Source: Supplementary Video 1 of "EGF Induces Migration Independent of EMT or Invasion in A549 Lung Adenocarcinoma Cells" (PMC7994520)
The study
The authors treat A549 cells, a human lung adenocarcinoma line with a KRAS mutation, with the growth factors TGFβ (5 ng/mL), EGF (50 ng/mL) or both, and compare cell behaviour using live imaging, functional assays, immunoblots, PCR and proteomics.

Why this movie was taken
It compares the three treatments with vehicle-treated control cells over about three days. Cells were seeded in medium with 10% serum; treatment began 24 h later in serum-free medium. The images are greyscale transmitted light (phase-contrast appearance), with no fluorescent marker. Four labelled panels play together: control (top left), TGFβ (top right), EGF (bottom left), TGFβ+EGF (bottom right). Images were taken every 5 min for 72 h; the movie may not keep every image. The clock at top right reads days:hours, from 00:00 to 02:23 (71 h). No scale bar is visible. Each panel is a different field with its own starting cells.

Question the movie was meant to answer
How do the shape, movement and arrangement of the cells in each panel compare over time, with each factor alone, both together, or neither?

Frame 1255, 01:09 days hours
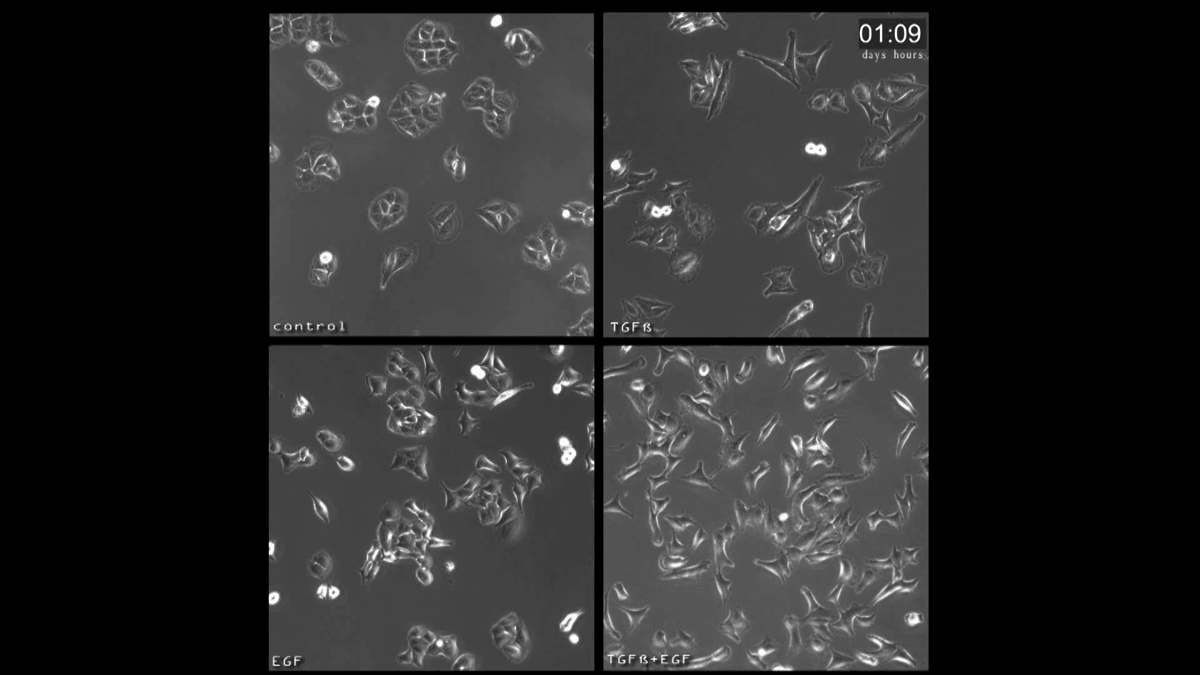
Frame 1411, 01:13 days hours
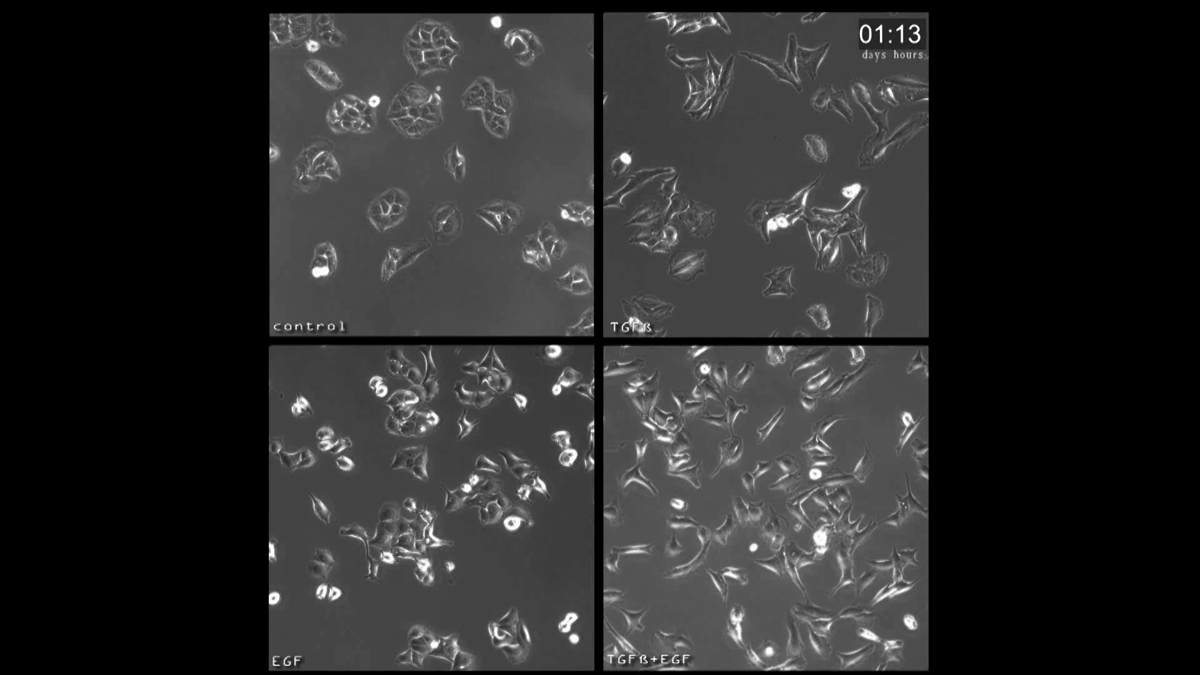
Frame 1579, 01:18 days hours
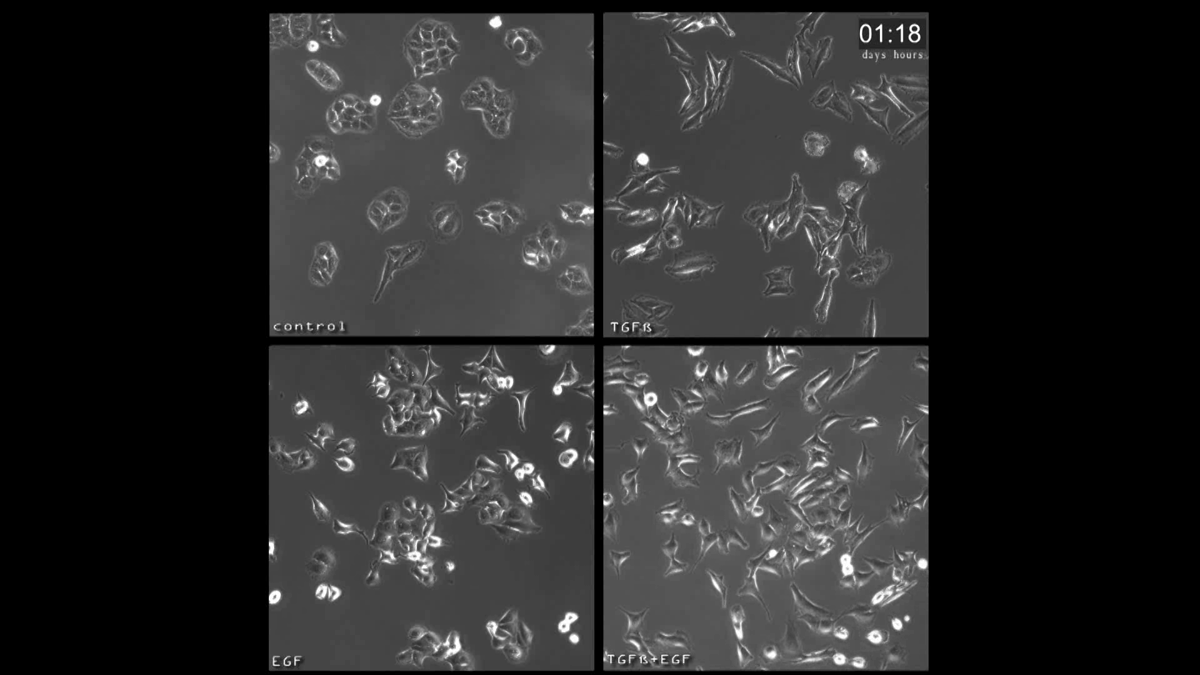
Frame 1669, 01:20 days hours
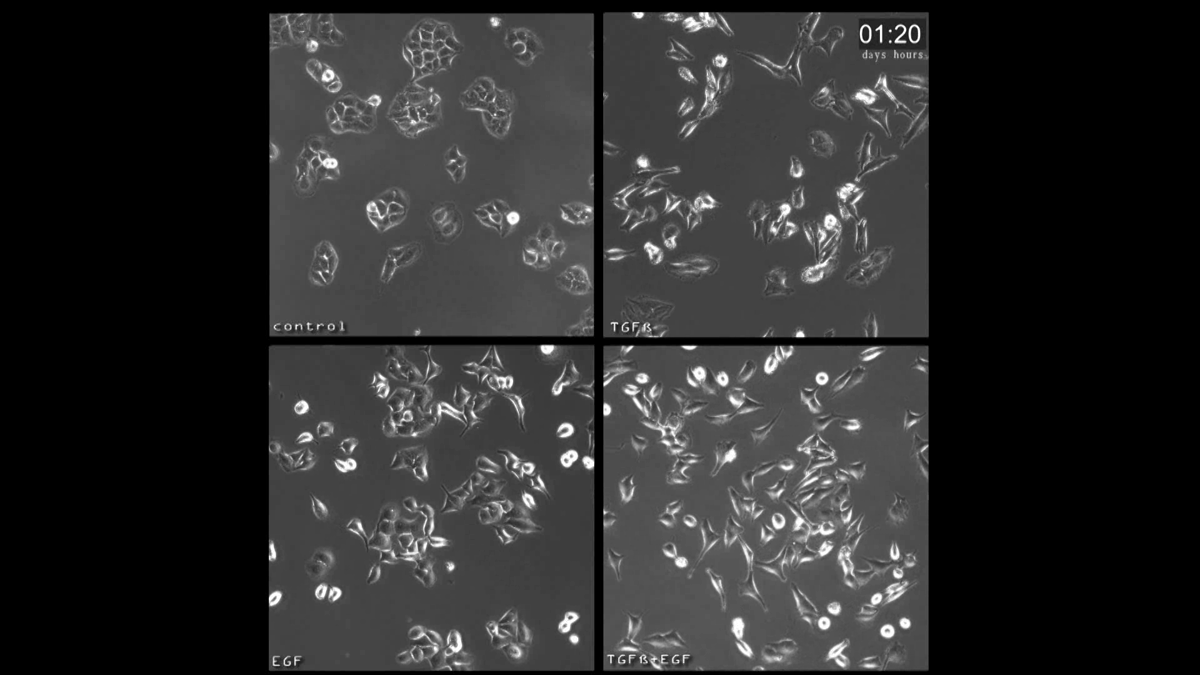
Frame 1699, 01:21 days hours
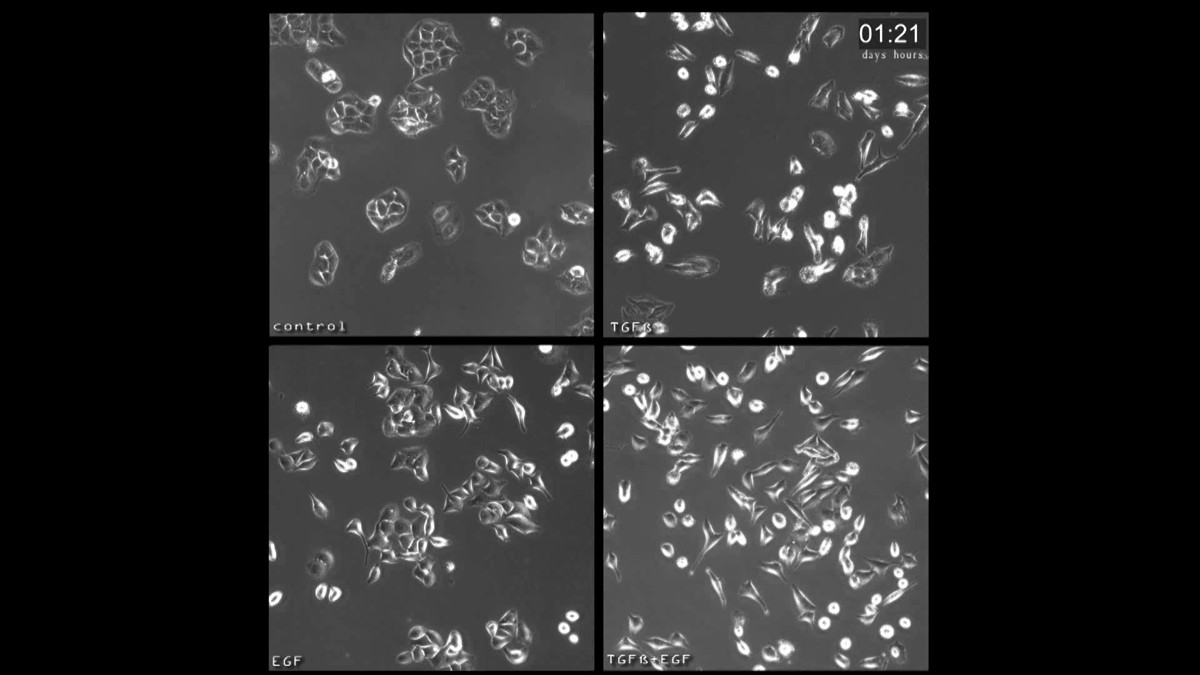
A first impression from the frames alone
Isolated rounded pairs under EGF stay round and nearly in place for over a day. Several paired oval bodies appear by about 28 to 33 h and are still visible as rounded pairs at almost the same places near the end, whereas control daughters reflatten within hours. The pair shape suggests recent division followed by failure to respread (inference). Many EGF cells inside islands remain spread, so neighbour contact may rescue adhesion while lone daughters cannot re-form integrin contacts under sustained EGF in serum-free medium. That would be a specific defect at mitotic exit rather than general toxicity. Death of paired cells is the main alternative.

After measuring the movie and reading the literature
Some EGF-treated cell pairs stay round after division
In one EGF-treated field of lung cancer cells, three of seven scored divisions outside the islands left pairs that stayed round and almost still for about 37 to 44 hours, but the other four flattened at first, so a rule that lone daughters cannot reattach does not hold.

What could not be tested comes first: there is no death dye, nuclear marker, adhesion readout, inhibitor washout or second EGF movie, and no formal comparison of lone with contacting divisions. The cause is therefore open.

The observation is real. All three named pairs trace to visible divisions. At lower right an attached cell rounds and cleaves by frame 1026, and its daughters stay refractile for about 44 h, drifting about 4 pixels. At lower left a pair forms at about 1076 and persists about 42 h. At the right edge a flat cell cleaves at about 1231-1241, and the pair stays bright for about 37 h before it is displaced and turns granular.

The proposed rule, that lone daughters under EGF cannot reattach and neighbours rescue them, fails as an absolute. Of seven divisions scored outside islands, three stayed round and four flattened within about 1-3 h. One of the four lies directly above the lower-left pair, and its daughters were flat for about 37 h. A pair born touching an island stayed largely unspread for about 30 h, and the right-edge pair had a touching neighbour itself. Still, most contacting divisions appeared to flatten (not counted), so a graded effect of contact is not excluded. Timing is equally suggestive: none of three stayed round before 27 h, three of three at 27-33 h, none of one at 62 h. The sample is biased, since the failures were named in advance.

Death is unlikely for the first two pairs, which keep changing shape, although their activity is only modestly above that of an inert sphere; it is quite possible for the third. The lower-left mother was unspread from frame 1. A comparable control mother gave daughters that flattened only by 12 h.

The simplest account is the EGF phenotype already in the paper: round, sphere-shaped cells 'reminiscent of dividing cells', smaller than controls, and dependent on EGFR, MEK and ROCK but not FAK. One undivided cell also rounded, and a second probably did, though less continuously than the pairs. Bright material rises most in EGF, but also in the combination and slightly in TGFβ, without correction for cell number. M-phase length is unchanged.

What is left as new is small: in this field, some divisions led directly into long-lasting round pairs, a fate I did not find described. Related work shows Ras-ERK signalling speeding respreading in MCF10A and ROCK-dependent rounding after partial de-adhesion. Scoring respreading against mother shape, contact and time in replicate recordings would decide whether division matters.

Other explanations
(a) Lone daughters cannot respread and contact rescues them. For: 3 of 7; most contacting divisions flatten by eye. Against: 4 of 7 flatten; 1 contacting pair fails; the right-edge pair itself had a contact. Absolute rule refuted; a graded effect of contact is untested, about 0.15.
(b) Mitosis raises the chance of entering the round state. Pairs stay round longer than the undivided cells followed; too few to test. About 0.2.
(c) Time in EGF or serum-free medium sets the outcome. Stay-round: 0 of 3 before 27 h, 3 of 3 at 27-33 h, 0 of 1 at ~62 h. Suggestive only; about 0.3 as a contributor.
(d) Mother's poor attachment is inherited. Fits lower left and the slow control pair, not the flat right-edge mother. About 0.3 as a partial cause.
(e) Death. Pairs 1-2 change shape over ~40 h, but their mean frame change (3.2-6.7) is only modestly above the inert sphere's (1.5-3.2); pair 3 overlaps it and ends granular. No dye. About 0.1 for pairs 1-2, 0.4 for pair 3.
(f) Mitotic or cytokinetic arrest: cleavage seen in 3 of 3; M-phase length unchanged in the paper. Abscission is not visible here. About 0.05.
(g) Artefact or the ~45 h disturbance: pairs predate it. About 0.02. Contributors overlap, so these do not sum to 1.

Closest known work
Nearest: PMC7994520 (source, opened). Same movie and EGF round-cell phenotype. Left as new: only that 3 of 7 scored divisions outside islands passed directly into long-lasting round pairs.
PMC7614879 (opened, passages): Ras-ERK signalling changes post-mitotic respreading in MCF10A through contractility; there it ACCELERATES respreading, the opposite direction.
PMC10165398 (opened, passages): partial loss of adhesion rounds interphase cells through ROCK; enzymatic, no EGF.
PMC6635457 (abstract only): ERK/RSK and myosin phosphatase; a lead only.
Other searches listed no A549/EGF daughter-pair report; searches covered titles and abstracts only.

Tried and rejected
Automatic rounding-event detection (92 control, 99 TGFβ, 92 EGF) mixes divisions, deaths, moving cells and edge cells, so it was not used as a division count. It also missed the lower-left division (unspread mother), which I added by hand, so the 3 of 7 sample is not unbiased: the failures were chosen because the first reader named them. The isolation cutoff (<900 px) is crude. A check's foreground measure saturated and its background box held cells. TGFβ+EGF divisions were not scored. No contact-versus-lone test was made.

